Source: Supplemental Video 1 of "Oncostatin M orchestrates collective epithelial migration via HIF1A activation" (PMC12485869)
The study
The authors treat MCF10A cells, a non-tumorigenic human mammary epithelial line, with the cytokine Oncostatin M (OSM) or other ligands, film them, and test which molecules influence how the cells behave.

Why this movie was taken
It is one of a pair showing OSM-treated cells with either vehicle or Compstatin, an inhibitor of complement protein C3, added at the same time as OSM. From the file order this is probably the vehicle movie, but no label in the frames confirms it. Cells were seeded on collagen-coated 24-well plates and given 10 ng/ml OSM. The movie is a single greyscale panel, apparently label-free, from an Incucyte S3 microscope; no colour or fluorescent marker is shown. Images were taken every 30 min for up to 48 h. The printed clock reads hours:minutes, presumably since treatment; the usable frames run from 37:00 to 48:00. No scale bar is shown.

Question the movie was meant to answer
How are the cells arranged, and how do they move relative to their neighbours, under this treatment?

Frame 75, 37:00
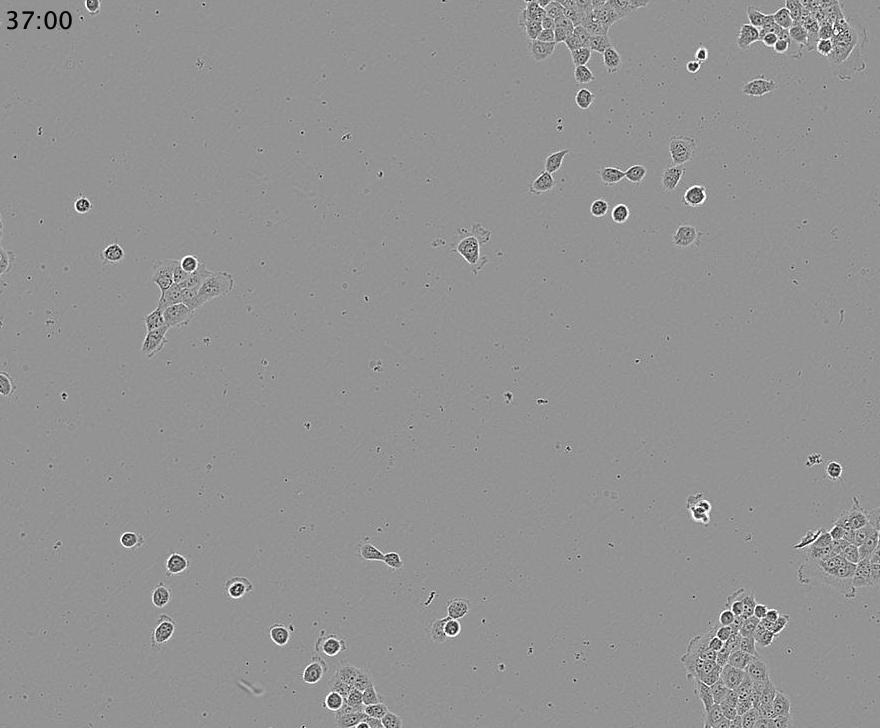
MCF10A mammary epithelial cells grip collagen mainly through integrins and each other through cadherin junctions. Crawling cells push out actin-driven lamellipodia, and junctions can transmit their pull, so a group may travel together or break up depending on the balance of adhesion and traction. OSM binds OSMR/gp130 and activates JAK–STAT3 signalling, along with MAPK and PI3K, changing genes that set motility and adhesion. In other MCF10A work, OSM favours clustering and collective movement. Complement C3, better known from innate immunity, is the molecule tested by the companion Compstatin movie; this is probably the vehicle condition, so C3 should be uninhibited.

At 37 h, long enough for OSM-driven transcription to have acted, the population is split. Many cells sit in cohesive, closely packed islands, some edged by broad, thin lamellae, so border cells probably provide traction. Others remain single or paired across mostly bare collagen. Several singles are compact with bright rims, meaning they are weakly spread or rounded, possibly for division. In the close-up, two tapered cells touch at a narrow point: either a new contact, a separating pair or daughters still linked after division. A loose string of cells extends from one island, but a still cannot show whether they are leaving or joining.

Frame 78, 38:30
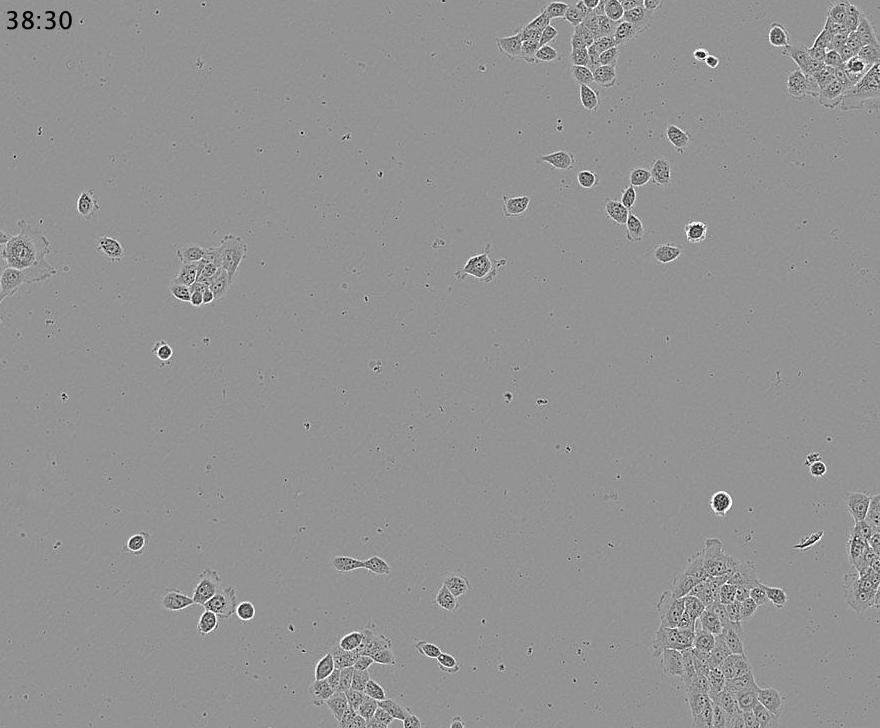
The cells are moving fast and mostly gathering, while the islands travel as joined sheets. In the lower-right island, rounded cells at the tip flatten within 30 minutes and a broad lamella pushes onto bare collagen. By 38:30 the whole front has advanced with its cells still in contact, as expected if actin-driven border cells pull and cadherin junctions carry the load. The small island at left instead draws in its trailing cells and becomes compact, so junctional tension probably outweighs traction there.

Scattered cells at lower left first touch in a line, then form a four-cell cluster, and two singles join the island beside them. The string below the top island stays attached, favouring joining over leaving. Contacts are not all stable, since one upper pair appears to separate. The tapered pair above the bottom island stretches without parting, so it is firmly linked, by adhesion or unfinished division.

Division adds cells as well: by 37:30 a round cell in the left island, one beside the bottom island and one among the upper singles each give way to two small touching bodies. By contrast, a lobed cell above the lower-right island closes up into one round body and stays round, as in failed cytokinesis, although poor attachment is possible. Without the Compstatin movie, none of this can be assigned to C3.

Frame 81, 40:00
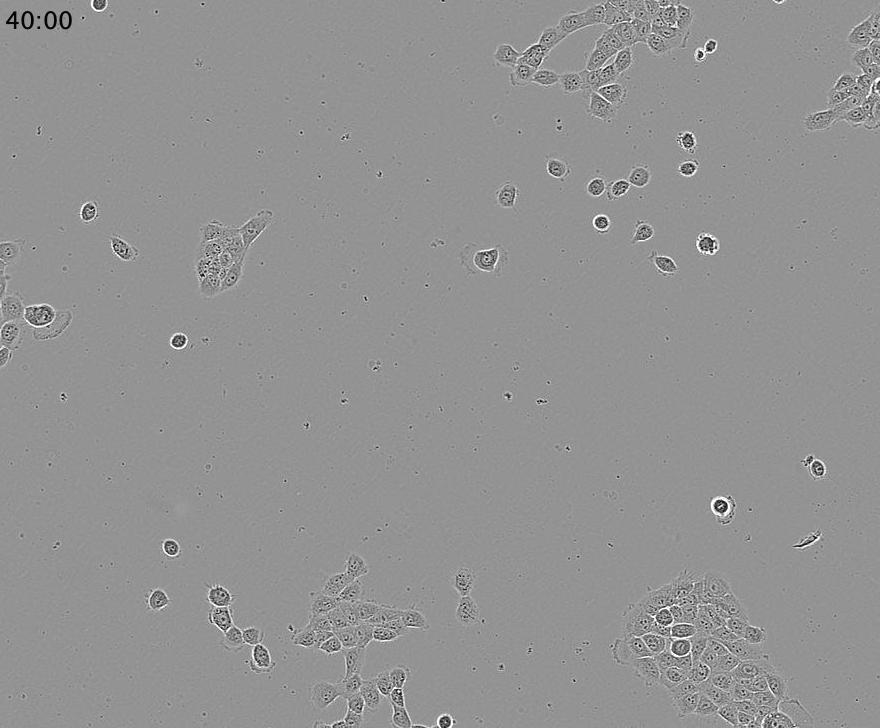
The islands keep absorbing neighbours and remodel as linked sheets, while contacts between scattered cells remain brief. Both nearby pairs join the bottom island: one docks by 39:00, and the long-tapered pair merges by 40:00. That island also stretches into a narrow neck without breaking, so its junctions probably bear load as its two halves pull apart. An arm of the top island curls round and reattaches by 39:30, enclosing bare collagen.

The lower-right island's advance was not sustained: its pointed front draws back and the sheet broadens sideways, suggesting that traction shifted to other border cells.

By contrast, the loose upper-right cluster breaks up within 30 minutes; three cells regroup by 40:00 and several singles round up. Their junctions probably had not matured, which qualifies the earlier "mostly gathering".

Division probably adds cells too: a round cell beside the lower-left cluster is replaced at 39:00 by two small touching cells, and the cluster becomes a chain.

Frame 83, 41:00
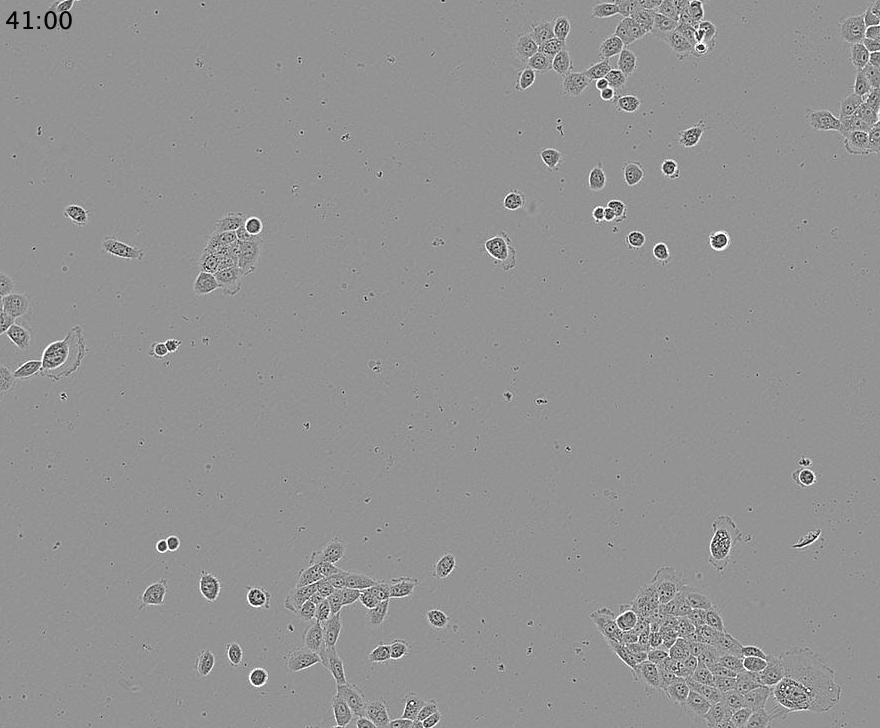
Weak contacts are now failing while the dense sheets mostly hold, so cell gain and loss run side by side. The lower-left chain breaks into two pairs and a single by 40:30, one pair joined only by a thin tether, and into five singles by 41:00. A nearby pair stretches and parts the same way, probably because traction outpaces young junctions. The top island's arm also fails: its ring opens at 40:30, and by 41:00 a small cluster has largely pulled away. The earlier "reattachment" was therefore temporary, and islands can fragment.

The bottom island's neck survives as a file of elongated cells, consistent with load-bearing junctions. At the lower-right island's edge, one very large cell throws a broad lamella onto bare collagen yet stays attached.

Division is clear in two isolated round cells: one is two touching daughters by 40:30, already spreading by 41:00, and the other splits by 41:00, so their rounding was mitotic. The cell above the lower-right island ends differently: round since 37:30, it respreads at 40:30 as one large granular cell with no daughter. It probably failed to divide, leaving one enlarged and perhaps polyploid cell, although slow reattachment would look similar.

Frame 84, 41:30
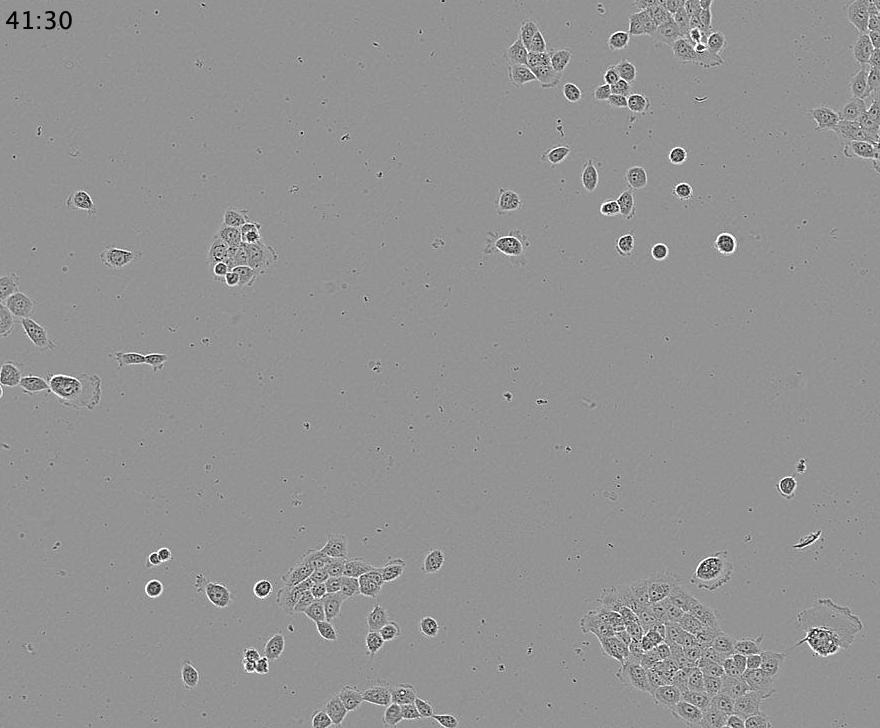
Traction is now breaking even the stronger junctions. The bottom island's neck parts: the upper sheet gathers into a compact group, the lower cells form a separate chain, and bare collagen opens between them. The neck's earlier survival therefore showed only temporary load-bearing. At the lower-right island, the very large border cell pulls its body clear of the sheet, its broad lamella ahead, but a thin tail still ties it to the edge, probably the last adhesion being drawn out. The sheet behind stays intact, so one strongly pulling cell need not scatter its neighbours. The top island's detached arm is now a compact cluster, with a smaller clump nearby.

At left, the two small daughters flatten and stretch in opposite directions yet stay joined at a narrow waist, through a new junction or a remaining midbody. Another large lamellar cell also keeps its narrow link to a neighbour. Two spread cells beside the bottom island round up, possibly for mitosis. A round cell nearby is replaced by several small lobes, either blebbing death or abnormal division.

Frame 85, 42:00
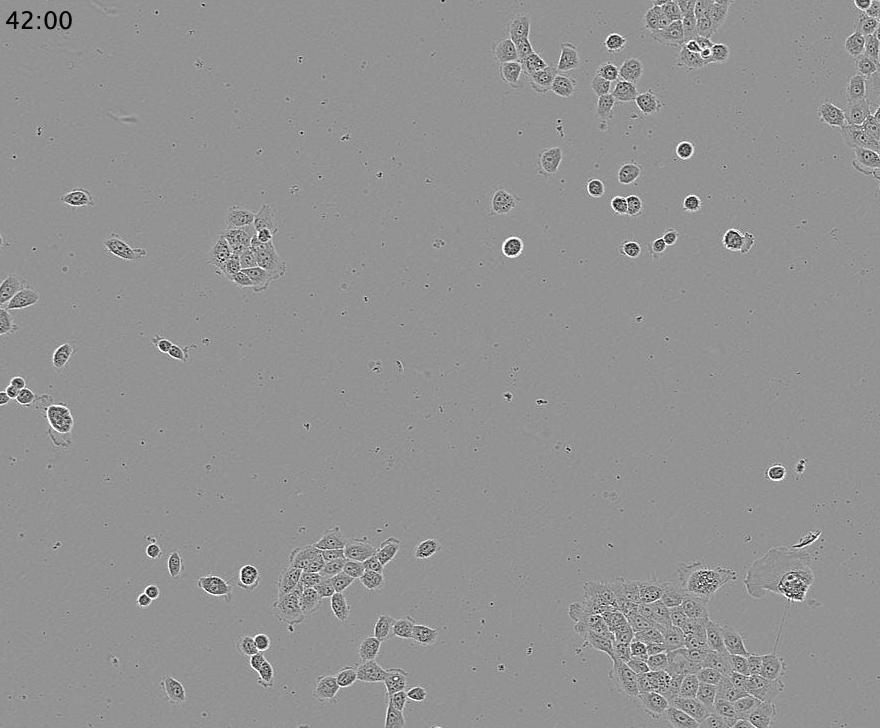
Broken connections do not commit cells to scattering, because dispersed cells keep finding new partners. Beside the bottom island, the small group below the broken neck links with the lower chain and a nearby single to form a continuous branched string, so new junctions can form within 30 minutes. At the lower-right sheet, the large cell that respread after its long rounding has crawled over and docks on the upper edge. The departing giant swings its lamella to the other side while its tail draws out into a long, taut tether, probably a retraction fibre.

The detached upper cluster loosens into an open string, whereas the left island stays cohesive. The narrow-waisted daughters shorten and round up without separating, and the large left-hand cell pulls in most of its lamella and loses its close link to its neighbour.

Division continues: round cells at lower left and upper right are each replaced by two small touching cells, and the earlier lower-left daughters part as one spreads. The suspicious lobes now resemble intact, separate cells, favouring division, perhaps abnormal, over blebbing death.

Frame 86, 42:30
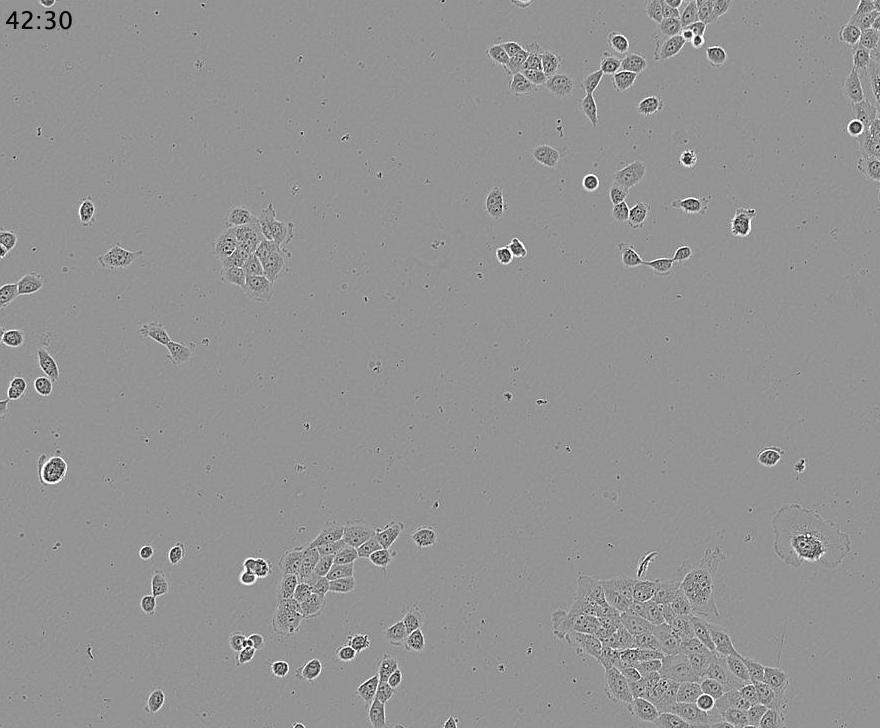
The scattered cells are cycling between contraction and spreading, and only well-connected sheets keep their contacts through it. The branched string beside the bottom island breaks into a trio, a pair and a short column, so its links were touching rather than mature junctions. The narrow-waisted daughters instead re-spread, with ruffled fronts facing opposite ways, and still hold at their waist.

The giant cell is now free: its tether has parted, leaving a short remnant at the sheet, and its lamella spreads on nearly all sides. The cell that docked on that sheet has flattened into its edge. The large left cell, already separated from its neighbour, draws in its last ruffles and rounds up well away, probably by actomyosin contraction and rapid detachment of its rear.

The detached upper string re-compacts, while other singles there form short chains. One isolated round cell becomes two, probably by division. Beside the bottom island, a round cell gives way to a multilobed clump, through division, abnormal division or a neighbour joining.

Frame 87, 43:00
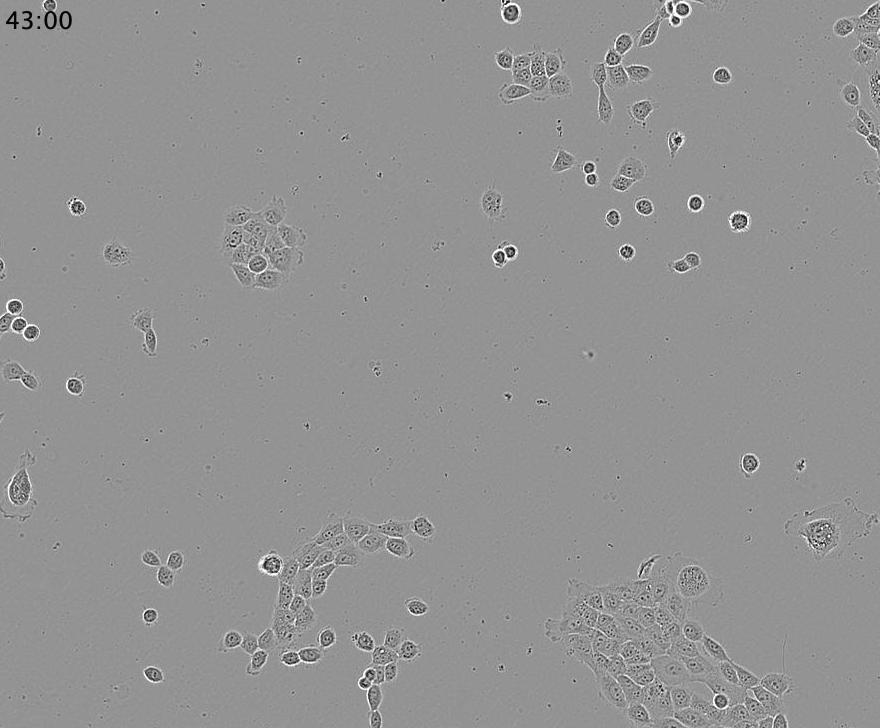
The bottom island is recruiting again, and the links lost half an hour ago are re-forming beside it. A nearby clump of small cells unfolds into a short chain touching the island's lower tip, while the trio and column reconnect into a branched group. These cells probably cling through young cadherin contacts that crawling easily breaks and remakes. Likewise, a lower-left pair splits as one partner joins two singles.

In the upper right, two loose groups fall apart and several spread cells round up, whereas the left island stays joined around one rounded cell, possibly pre-mitotic. One isolated round cell there becomes two, probably by division.

The large left cell respreads with ruffled lamellae at both ends, so its rounding was reversible retraction. The narrow-waisted daughters rotate, still joined. The multilobed clump is now one round, lumpy body against the island, making completed division less likely; failed cytokinesis, tight compaction or death remain possible.

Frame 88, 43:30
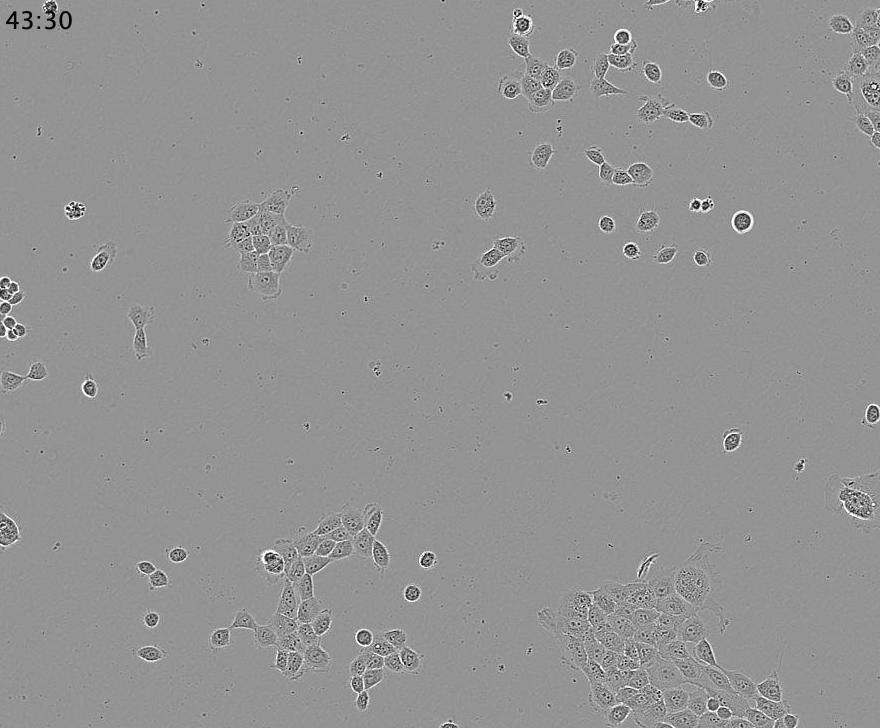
Neighbour capture is outpacing loss among the scattered cells. The branched group beside the bottom island draws its arms in to form a compact patch, as expected if actomyosin tension shortens newly joined contacts. In the upper right, two small round cells flatten and link with a nearby pair into a four-cell chain, while a separate trio forms. At left, more small cells crowd into the edge cluster, probably arriving from outside the field. Links still fail, however: the lower-left trio sheds one cell, and the narrow-waisted daughters stretch again without parting.

The two daughters below the upper cells spread broad lamellae yet stay joined, showing rapid re-adhesion after division. A ruffled upper-right cell becomes smoothly round, possibly entering mitosis. An isolated left cell breaks into many small lobes, suggesting apoptotic blebbing. The lumpy body on the bottom island now has a thin spread skirt, which weakens simple death; failed cytokinesis or one cell enclosing another remains possible.

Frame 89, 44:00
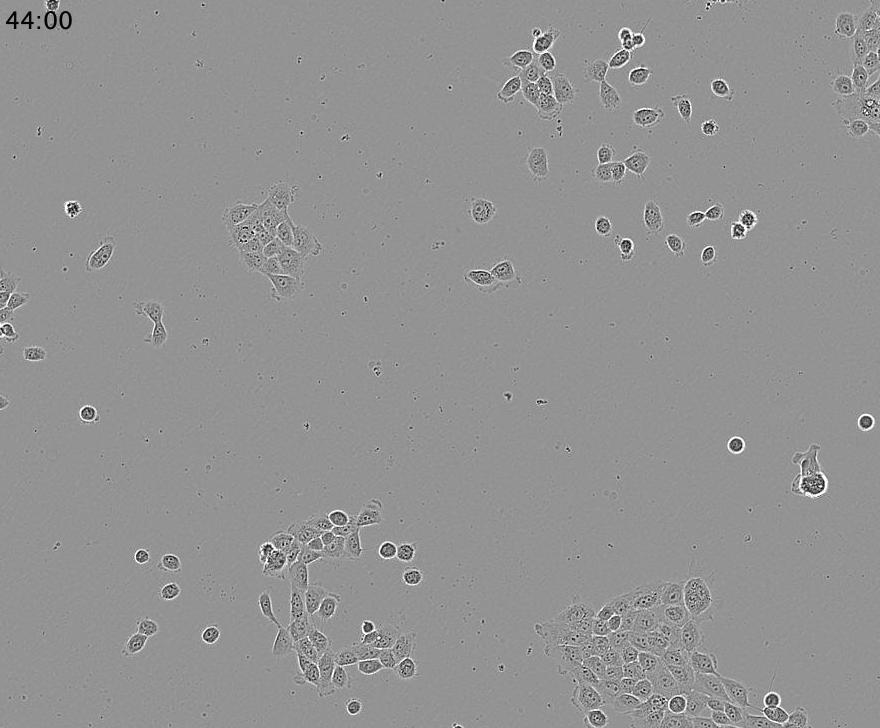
The bottom island now takes in the neighbouring patch as a unit, suggesting that small groups can fuse with sheets through new cell contacts. The gap closes along the island's lower edge, but one cell from the patch's tip is left behind. Contacts one cell wide do worse: the island's side chain drops its outermost cell, which rounds up, while the next cell stretches out on a thin tail. The upper-right trio and two left-hand pairs also part, although two lower-left singles pair up and the four-cell chain tightens into a cluster.

The giant cell collapses most of its lamella, probably by actomyosin contraction, and its body shifts across bare collagen without making contact with the sheet.

The smoothly round upper-right cell becomes two, supporting mitosis. The lumpy body opens into a spread granular part and a blebbed lobe, weakening simple compaction; two cells, one possibly dying, or one cell struggling to divide would both fit. The isolated blebbed cell stays shrunken, consistent with apoptosis.

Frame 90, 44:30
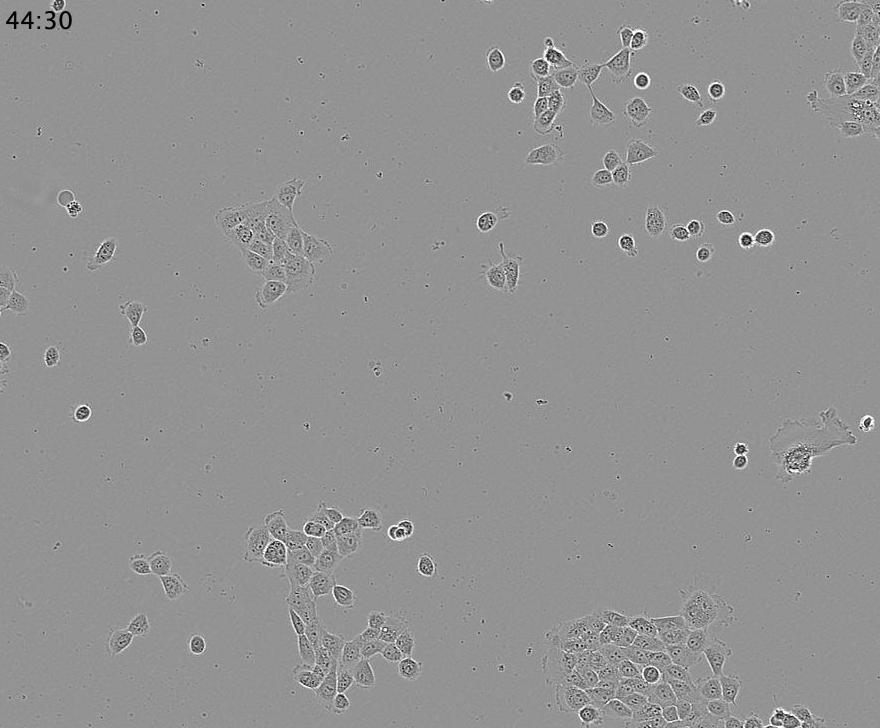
Cells cut loose half an hour ago are being recaptured. The bottom island pulls its nearly lost side chain flush against its flank, so even a thin-tailed link can survive long enough to be rescued, probably by actomyosin tension and renewed crawling. Three lower-left singles join into a chain. The detached upper cluster gains a one-cell-wide bridge to its right-hand neighbours while two cells separate on its other side.

The giant cell throws out a huge lamella away from the sheet, so its collapse was reversible contraction. The left island also spreads, extending edge cells without losing them.

The blebbed lobe on the bottom island is gone, and one rounded granular cell remains against a well-spread neighbour. The lobe was probably drawn back in, which favours failed cytokinesis over a dying cell. An isolated round cell near the giant becomes two small bodies, probably by division. By contrast, the shrunken left cell carries a smooth, empty-looking blister, supporting death with membrane failure.

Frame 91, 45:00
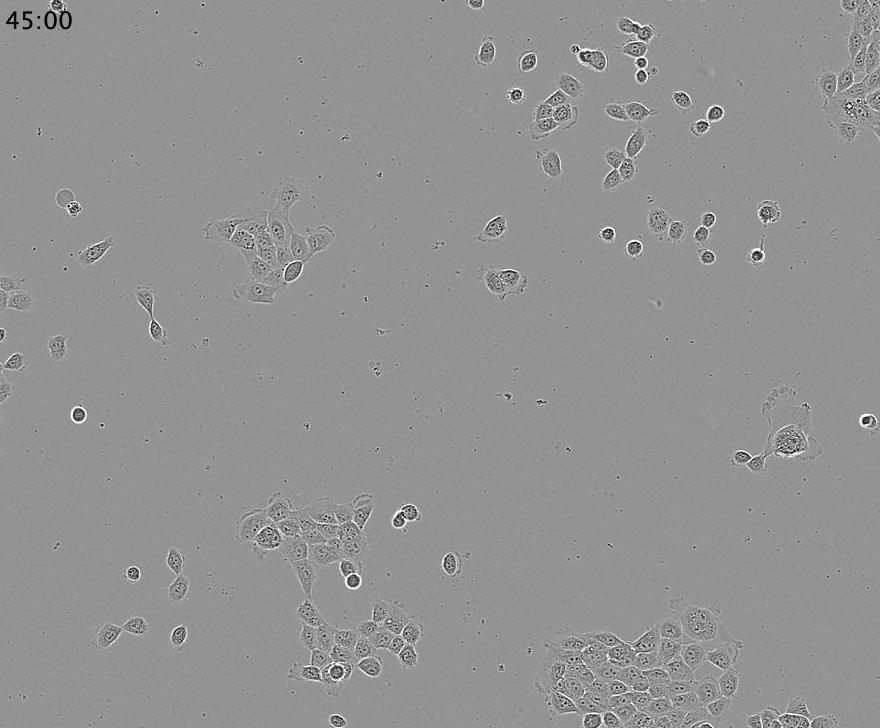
Traction is again pulling narrow links apart, while broader contacts mostly hold. The bottom island is drawn back into a neck, one stretched cell joining its upper sheet to the lower group, so the earlier gathering did not stabilise its middle. The captured patch stays merged below. The detached upper cluster loses its one-cell bridge and splits into separate groups. Two touching round cells to its right move apart, one trailing a thin tail toward the other, probably a retraction fibre. Nearby singles and pairs seem to swap partners, and the lower-left chain sheds one cell. The narrow-waisted daughters at left stretch farther than before, their waist thinned to a fine tether that still holds. A junction or an uncut midbody could bear that pull.

The giant cell swings its lamella toward the upper cells, so its polarity is unstable. Beside it, the two small bodies spread into cells and one touches its edge, supporting division and showing that even this isolated cell can gain contacts. The daughters below the upper cells stay compact and broadly joined.

